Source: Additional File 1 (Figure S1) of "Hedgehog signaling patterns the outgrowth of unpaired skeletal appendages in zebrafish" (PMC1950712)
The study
The authors describe early development of the zebrafish caudal (tail) fin using a GFP transgenic line, and use mutants, a drug inhibitor, gene expression analysis and cell transplantation to test what Hedgehog signaling does in it.

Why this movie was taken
It is part of the basic description of the line 2.2shh:gfp:ABC#15, with no treatment described. GFP (green) is driven by sonic hedgehog regulatory elements for floor plate and notochord; in this line the insertion site also causes ectopic GFP in the primordia of the median fins. One panel: lateral view of the tail region of an embryo/larva kept at 28°C, tail tip apparently to the right. The animation is assembled from stills taken once per day from 24 hours post fertilization, covering the first 20 days; the animal was temporarily anaesthetized and immobilized on an agar-coated plate for each image. The file has far more frames than daily stills, so many are probably repeats or blended transitions. No clock or scale is visible in the two frames seen; whether magnification is constant is unknown.

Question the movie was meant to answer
Where is GFP in the tail over the first 20 days, and how do its position, shape and brightness change?

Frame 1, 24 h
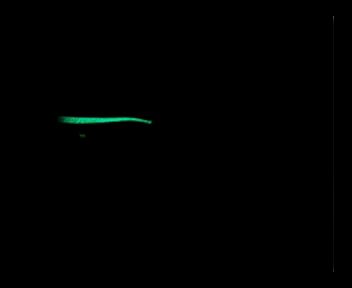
The embryo's axial midline is already driving the shh:gfp transgene, while its future tail fin is not yet visibly doing so. The notochord, a stiffening rod of cells, and the floor plate, the ventral strip of neural tube lying on it, are known sources of Sonic hedgehog. This secreted signal patterns neural tube and somites by relieving Smoothened from inhibition by Patched in receiving cells. GFP here reports the transgene's regulatory elements, not Shh protein or the cells responding to it, and in median-fin primordia it reflects the insertion site, so there it serves as a lineage-like marker of fin precursors.

At 24 h GFP fills one continuous axial band, thicker toward the trunk and tapering to a slightly ventrally bent tip. This fits an axis whose younger, posterior end was laid down last by the tail bud; floor plate and notochord cannot be separated at this resolution. A faint ventral patch beneath the trunk end may be cells near the hindgut or cloaca, though autofluorescence is possible. The surrounding fin fold is unlabelled and invisible. The series will show when fin-primordium cells light up, where they lie relative to the notochord, and how that domain changes as the skeletal fin replaces the larval fold.

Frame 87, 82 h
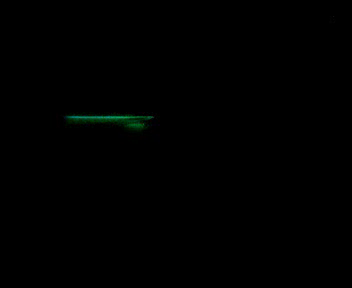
The caudal fin primordium has now become visible: cells just beneath the notochord, slightly trunkward of the tail tip, show faint GFP by about 50 h and form a distinct oval cluster by 82 h. Its ventral-only position is notable because the fin's main internal supports, the hypurals, are known to form later below the notochord. The cells are probably mesenchyme that will build them. Brightening could mean more labelled cells, stronger transgene activity, or both. It does not show that they express shh; in wild-type larvae shha is first reported in the fin fold only when rays emerge at about 9 days (PMC12396763).

The axial band has meanwhile resolved into two tissues. A thin dorsal line, most likely floor plate, persists, dimming by about 40% between 60 and 77 h and then partly recovering. The broader band below it, most likely notochord, holds its signal to about 55 h and then loses roughly two thirds by 82 h. Because both dim together at first, part of this may be exposure, but only the notochord keeps fading. Loss of shh expression as notochord cells vacuolate would explain it, with stable GFP slowing the decline, although shha transcripts are still reported in notochord at 2 and 5 days (PMC12396763). The tail tip has also straightened. The patch beneath the trunk end is gone by 43 h and remains unidentified. Blending between daily stills limits exact timing.

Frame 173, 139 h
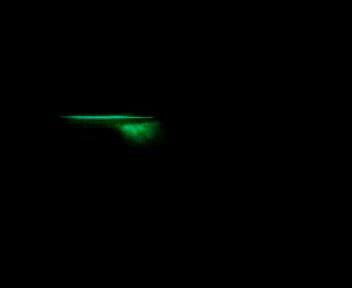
The fin primordium is expanding from a compact cluster into a fan that spreads into the ventral fin fold. Between 82 and about 130 h its cells brighten and the labelled cluster roughly doubles in area, with an increasingly ragged distal edge. By 139 h the labelled domain is much deeper and reaches as far caudally as the floor-plate tip, while the labelled axis has barely lengthened, so a change in magnification alone cannot explain it. The apparent jump may partly reflect a new daily still, focus or exposure.

Proliferation, migration of mesenchyme and newly activated transgene could all contribute. Faint streaks fanning ventrally and caudally suggest cells aligning along actinotrichia, the collagen-like fibrils that mesenchyme is known to follow into the fold; the fibrils themselves are not seen. This spread suggests the labelled population is broader than hypural precursors alone, as I had first proposed.

The floor plate stays bright, whereas the notochord has faded to a weak haze since about 91 h.

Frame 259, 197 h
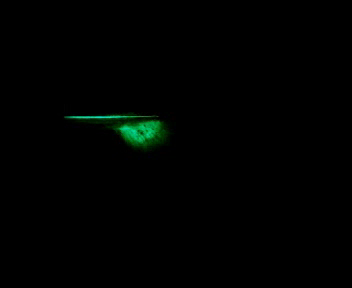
The caudal fin primordium is consolidating: its label fills the ventral fan almost evenly, and its outline, which expands quickly until about 158 h, then grows only slightly. The near-plateau in size supports my caution that part of the jump at 139 h reflected a new still. Brightness follows a different course, rising to about 158 h, creeping up until about 180 h and then rising again by more than a tenth by 197 h. More labelled cells or GFP accumulation could explain the brightening, as could focus or exposure. The domain ends in a dim ventral and caudal fringe that probably contains sparser mesenchyme.

Small dark gaps persist in the middle of the fan from about 158 h. They may be overlying melanophores or vessels; unlabelled tissue is also possible, and nothing yet shows hypural condensations. Oblique streaks in the ventral half still fit cells aligned along fibrils.

The floor plate remains bright trunkward but is thinner and dimmer over its caudal end, and the notochord haze is nearly gone. Just dorsal to that caudal end there is only a very faint haze, clearest near 160 h; it could be sparse dorsal cells or scattered light, and no discrete dorsal counterpart to the fin domain has formed.

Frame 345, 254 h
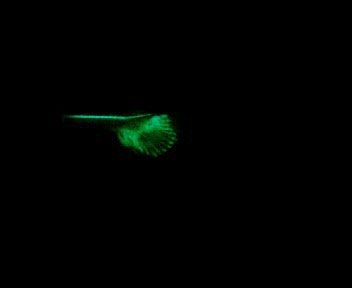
The caudal fin primordium is reorganizing from an even sheet into separate rays, while the tail axis begins to flex. Radial streaks sharpen mid-fan from about 206 h and reach the whole distal margin by 245 h, where roughly a dozen labelled strips end in discrete tips. This suggests mesenchyme gathering into ray primordia, which elsewhere form the bony lepidotrichia, starting centrally and adding outward. Bright ray tips could also include epidermal cells, since ray epidermis is known to express shh.

The floor plate's caudal end now tilts dorsally, most clearly between 235 and 245 h; blending hides the true pace. Notochord flexion is known to accompany hypural growth, and it swings the ventrally formed fin toward a caudal-facing position. A bright base remains while mid-fan dims, perhaps as cells redistribute or lose GFP; hypurals themselves are not resolved.

I earlier favoured melanophores or vessels for the central gaps, but some were probably early spaces between rays.

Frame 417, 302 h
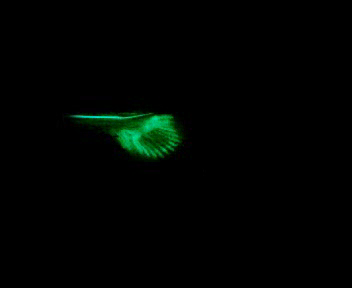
The caudal fin rays are consolidating and lengthening slightly, while axis flexion has visibly paused. Little changes until about 278 h. By 302 h the ventral ray primordia are thicker, brighter strips running from the fin base to the margin, and the fan reaches a little farther caudally, past the floor-plate tip. Continued gathering of mesenchyme into rays, with some distal outgrowth, would explain this. The uppermost rays blur together, perhaps from focus or crowding.

The mid-fan stays dim between the bright base and the ray ends, so its earlier dimming was not a one-frame effect. The base forms a band angled along the flexed axis, where ray bases would meet the hypurals, though cartilage itself is not visible.

A faint label is now clearer just dorsal to the bent floor plate. It could be sparse dorsal fin mesenchyme, but haze also rises beneath the axis, so brighter exposure or autofluorescence remains possible. The floor plate's tilt is essentially unchanged.

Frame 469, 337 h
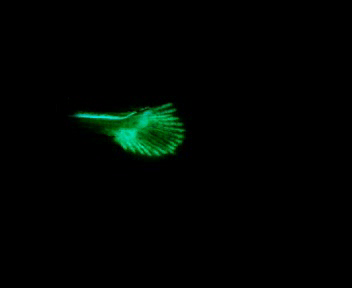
The tail axis has resumed flexing, and the ventrally formed fin is swinging into a caudal-facing position. The floor plate's end now rises much more steeply. Most of the change falls between 314 and 326 h, when two axis positions overlap at 320 h, so it is a blend of two stills and gives no true rate. The pause I noted earlier was therefore temporary.

The crowded upper rays have separated into discrete strips that splay dorsally above the trunk axis level, making a fuller, more symmetrical fan. Rotation of the hypural-supported base probably contributes, together with ray outgrowth and mesenchyme condensation; better focus may also help. The fan's ventral depth barely changes, which favours reorientation over uniform growth. The uppermost strip could include dorsally derived mesenchyme, but its origin is unresolved.

GFP stays strongest at the ventral ray bases, while mid-fan remains dim with fine rays crossing it. Beyond the bend, the floor plate signal is broken, perhaps by overlying pigment, focus or loss of label.

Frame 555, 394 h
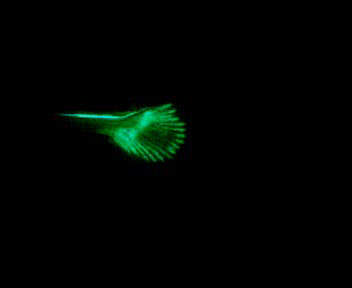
The caudal fin is now growing mainly in its ventral lobe. After almost no change until about 366 h, the ventral rays lengthen and reach deeper by 394 h, while the dorsal ray tips barely move and the caudal margin advances only slightly. That regional difference argues against magnification alone and fits distal outgrowth of ray mesenchyme, although fin spreading on the plate could contribute. Clearer notches between ray tips suggest that labelled cells are further segregated into rays, leaving weakly labelled inter-ray tissue.

GFP persists at the ray bases and distal ends, but mid-fan rays remain thin and dim. Proximal cells may be losing label as they differentiate, with younger labelled cells toward the margin; bone is not visible.

The floor plate now runs unbroken past the bend toward the upper ray bases, so its earlier gaps were probably pigment or focus rather than lost label. Its bend looks gentler, so posture or viewing angle may have exaggerated the steepness I described at 337 h; flexion has not visibly advanced.

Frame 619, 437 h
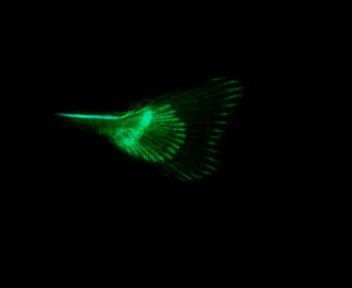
The caudal fin is passing to a much larger, two-lobed stage, in which GFP marks mainly the distal ends of long rays. The fin stays almost unchanged from 394 to about 430 h. At 437 h two stages overlap: the older short fan sits inside a faint larger fin, so this is a blend of stills rather than one fin with two rows of tips, and it gives no growth rate.

In the larger fin the outer rays reach farther than the central ones, giving the forked outline, and the dorsal lobe extends farthest caudally. The ventral bias I described at 394 h was therefore temporary. Rays are known to lengthen by adding material distally, so the labelled tips probably mark growth zones, with dim shafts left behind. Those tips could be young mesenchyme or distal ray epidermis, where shh is normally expressed.

The trunkward floor plate keeps its position and thickness, arguing against a simple magnification change, though a repositioned or rescaled still remains possible.

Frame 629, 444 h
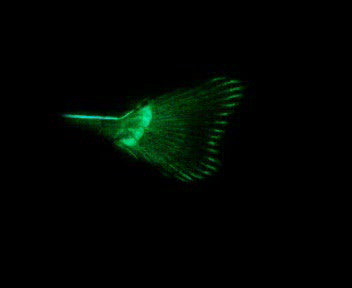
The caudal fin is now a forked, long-rayed structure with two separate labelled zones: the ray tips and a curved base. The inner row of tips faded in place while the outer row stayed still, confirming two blended stages rather than outgrowth seen here. The lengthening is uneven: measured from the axis bend, dorsal tips lie about 2.4 times as far out as in the earlier stage, but ventral and central tips only about 1.5 times. The base keeps a similar distance from the bend, and the floor plate in the tail stalk is no thicker, which strengthens the case for real, position-dependent distal growth over rescaling. Such a large daily step still suggests a longer gap between stills or another animal.

The base has resolved into a crescent of bright blocks divided by narrow dark gaps. These probably outline the distal ends of hypurals, or the tissue covering them, with the main gap perhaps the diastema between upper and lower fin lobes; cartilage itself is not shown. Ray shafts remain dim within a faint haze, consistent with label concentrated distally.

The floor plate again bends sharply upward, so the gentler angle at 394 h was probably posture or view.

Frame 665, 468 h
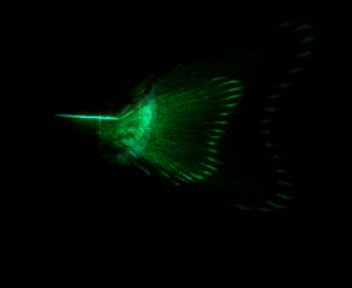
The caudal fin is moving to a still longer, more deeply forked stage, with GFP again concentrated at the ray tips. Nothing convincing changes until 464 h. At 468 h a faint larger fin overlaps the older one, so the two arcs of tips are again two stages and give no growth rate.

Both arcs carry a similar number of labelled tips, which favours lengthening of existing rays over addition of many new ones. Distal addition, with labelled cells staying at the advancing ends, would explain this. Short streaks along the ventral edge near the base may be tips of small procurrent rays.

The incoming base is also taller, probably as hypurals and surrounding tissue enlarge. Because base and rays expand together, rescaling remains possible. A straight seam across the tail stalk suggests pieced images, so the steady trunkward floor plate I cited at 437 h is weaker evidence against magnification.

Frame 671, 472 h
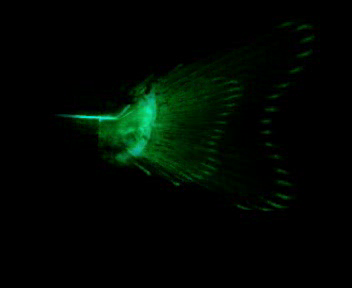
The caudal fin is still passing into its longer, deeply forked stage, and both arcs of labelled ray tips hold their positions: the outer arc brightens while the inner one fades. This confirms two blended stills, so no outgrowth is being watched here.

From base to tip, the central rays of the newer stage are about 1.6 times as long, and the outer ones about 1.8 to 1.9 times. The crescent-shaped base is itself about 1.5 times as tall and the floor plate in the tail stalk is markedly thicker, whereas the distance from axis bend to crescent grows only about 1.2 times. Much of the central lengthening could therefore be overall tail enlargement, or a higher magnification in the newer tail image. The extra length of the outer rays is what uniform rescaling cannot produce, and fits position-dependent distal growth. GFP remains at the tips above dim shafts, as expected if labelled cells stay with the growing ends.

The base now forms a taller, more continuous crescent, probably reflecting enlarged hypurals or tissue over them. Two ventral streaks persist while their neighbours fade, supporting procurrent rays in the newer stage. The floor plate's steeper end segment is replacing the shallower one, which fits further flexion, though posture could contribute.

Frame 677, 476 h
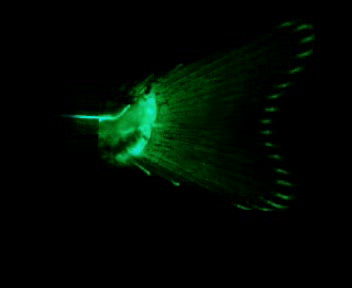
The caudal fin is now seen as a single stage, a deeply forked fin with GFP in two separate zones: the ray tips and the hypural-level base. The older fin's tips fade out by about 475 h while the outer tips hold still, so no outgrowth occurs in view. About 18 tips remain, close to the 18 principal caudal rays known in zebrafish.

Shaft haze weakens away from the base, leaving a dark stretch before each tip. Cells left behind as rays lengthen therefore probably lose GFP, while the tips keep or renew it, either in young mesenchyme or in shh-expressing epidermis.

The crescent again shows narrow dark gaps, so the continuity I described at 472 h was partly blending. The gaps may mark boundaries between hypurals; a much broader dark band crossing the ventral base obliquely is more likely overlying melanophores or unlabelled tissue. Short streaks persist along both dorsal and ventral edges, consistent with procurrent rays on both sides. The floor plate ends in one steep segment, upturned by about 45 degrees, supporting a flexed axis. It is nearly twice as thick caudal to the image seam as trunkward of it, so the tail may be shown at a higher magnification than the trunk.

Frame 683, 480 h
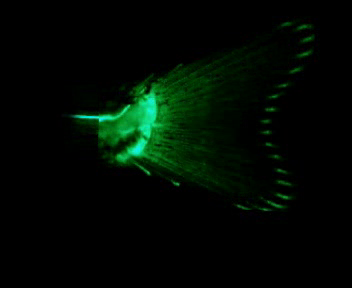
The caudal fin shows no structural change over these last hours: the ray tips, hypural-level base, edge streaks and upturned floor plate all hold position. The tips and base brighten slightly until about 477 h, when the blend into the final still ends, and then stay constant, so the pause says nothing about whether growth has stopped.

In this end state each principal ray carries what looks like a single labelled tip. In regenerating zebrafish fins, the single shh-expressing domain at a ray's end splits into two, a change proposed to correlate with ray branching (PMC3484062). If these tips are that epidermis, most rays have probably not begun branching, although close pairs could be missed at this resolution, and mesenchyme remains an alternative. My match to 18 principal rays is only approximate, because the outermost tips could belong to procurrent rays.

Over the series, GFP has gone from a ventral primordium below the axis to a base and ray tips separated by weakly labelled shafts.

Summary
The caudal fin arises from cells beneath the tail axis and becomes a caudal-facing fork of rays. At 24 h GFP marks only a continuous axial band. By 82 h it has resolved into a persistent dorsal line, probably floor plate, and a fading notochord, while a GFP-labelled fin primordium has appeared ventrally, first faintly by about 50 h. The primordium, probably mostly mesenchyme, fans into the fin fold by 139 h and brightens by 197 h. Around 206–254 h its label separates into ray primordia, and the axis begins flexing dorsally, its end rising from about 9° (254–302 h) to 26° by 337 h and about 45° at the end, swinging the fin caudally. From about 437 h successive stages show longer rays and a deepening fork. By 480 h GFP is concentrated at a hypural-level base and the ray tips, with dim shafts between, as expected if rays lengthen distally and cells left behind lose label. GFP reports transgene activity and GFP persistence; it does not show Hedgehog reception, bone or cartilage.

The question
The movie answers clearly where GFP lies and how its pattern changes, but only partly how its brightness changes. GFP passes from the axis (24 h) to a ventral primordium (82 h), a filled fan (197 h), rays with a bright base (254–394 h), and finally base and tips separated by dim shafts (476–480 h). Within a still, the tip, shaft and floor-plate contrasts are convincing. Brightness between days is uncertain because exposure and focus may differ. Blended stills (320, 437 and 468–472 h) give no growth rates. At 480 h the floor plate steps and nearly doubles in thickness at the seam across the tail stalk, which indicates pieced images, perhaps at different scales, so the final size increase remains tentative.

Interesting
First, the ray tips keep GFP while the shafts dim. The tips may be growth-zone mesenchyme or shh-expressing epidermis; shha is first reported in the wild-type fin as rays emerge at about 9 days (PMC12396763), so tip GFP could reflect normal expression where early primordium GFP does not. The pattern is certain, the cell type is not. Sections stained for GFP, shh RNA and epidermal or osteoblast markers would decide; photoconverting tip cells would show whether they travel with the tip or leave progeny behind.

Second, both fin lobes may derive largely from the ventral primordium, since no discrete dorsal counterpart appeared, only a faint dorsal haze, and the upper rays emerged as the axis flexed. Other work likewise places the first rays ventral to the notochord, with flexion reorienting the fin (PMC12396763). I am moderately confident, but sparsely labelled or unlabelled dorsal mesenchyme could contribute. Photoconverting the primordium at 82 h and tracing it into the upper rays would test this.

Third, the fork deepens because outer rays gain more than central ones. At the 437 h transition dorsal tips move about 2.4 times farther from the axis bend but central tips only about 1.5 times; at the 468 h transition outer rays lengthen about 1.8–1.9 times and central rays about 1.6 times, while the base also becomes about 1.5 times taller. Overall enlargement or rescaling could explain much of the last step, but not the outer–central difference, which suggests position-dependent ray growth. Confidence is moderate, given the pieced images. Daily calcein or alizarin labelling of identified rays in one fish at fixed scale, plus EdU at the tips, would measure it.

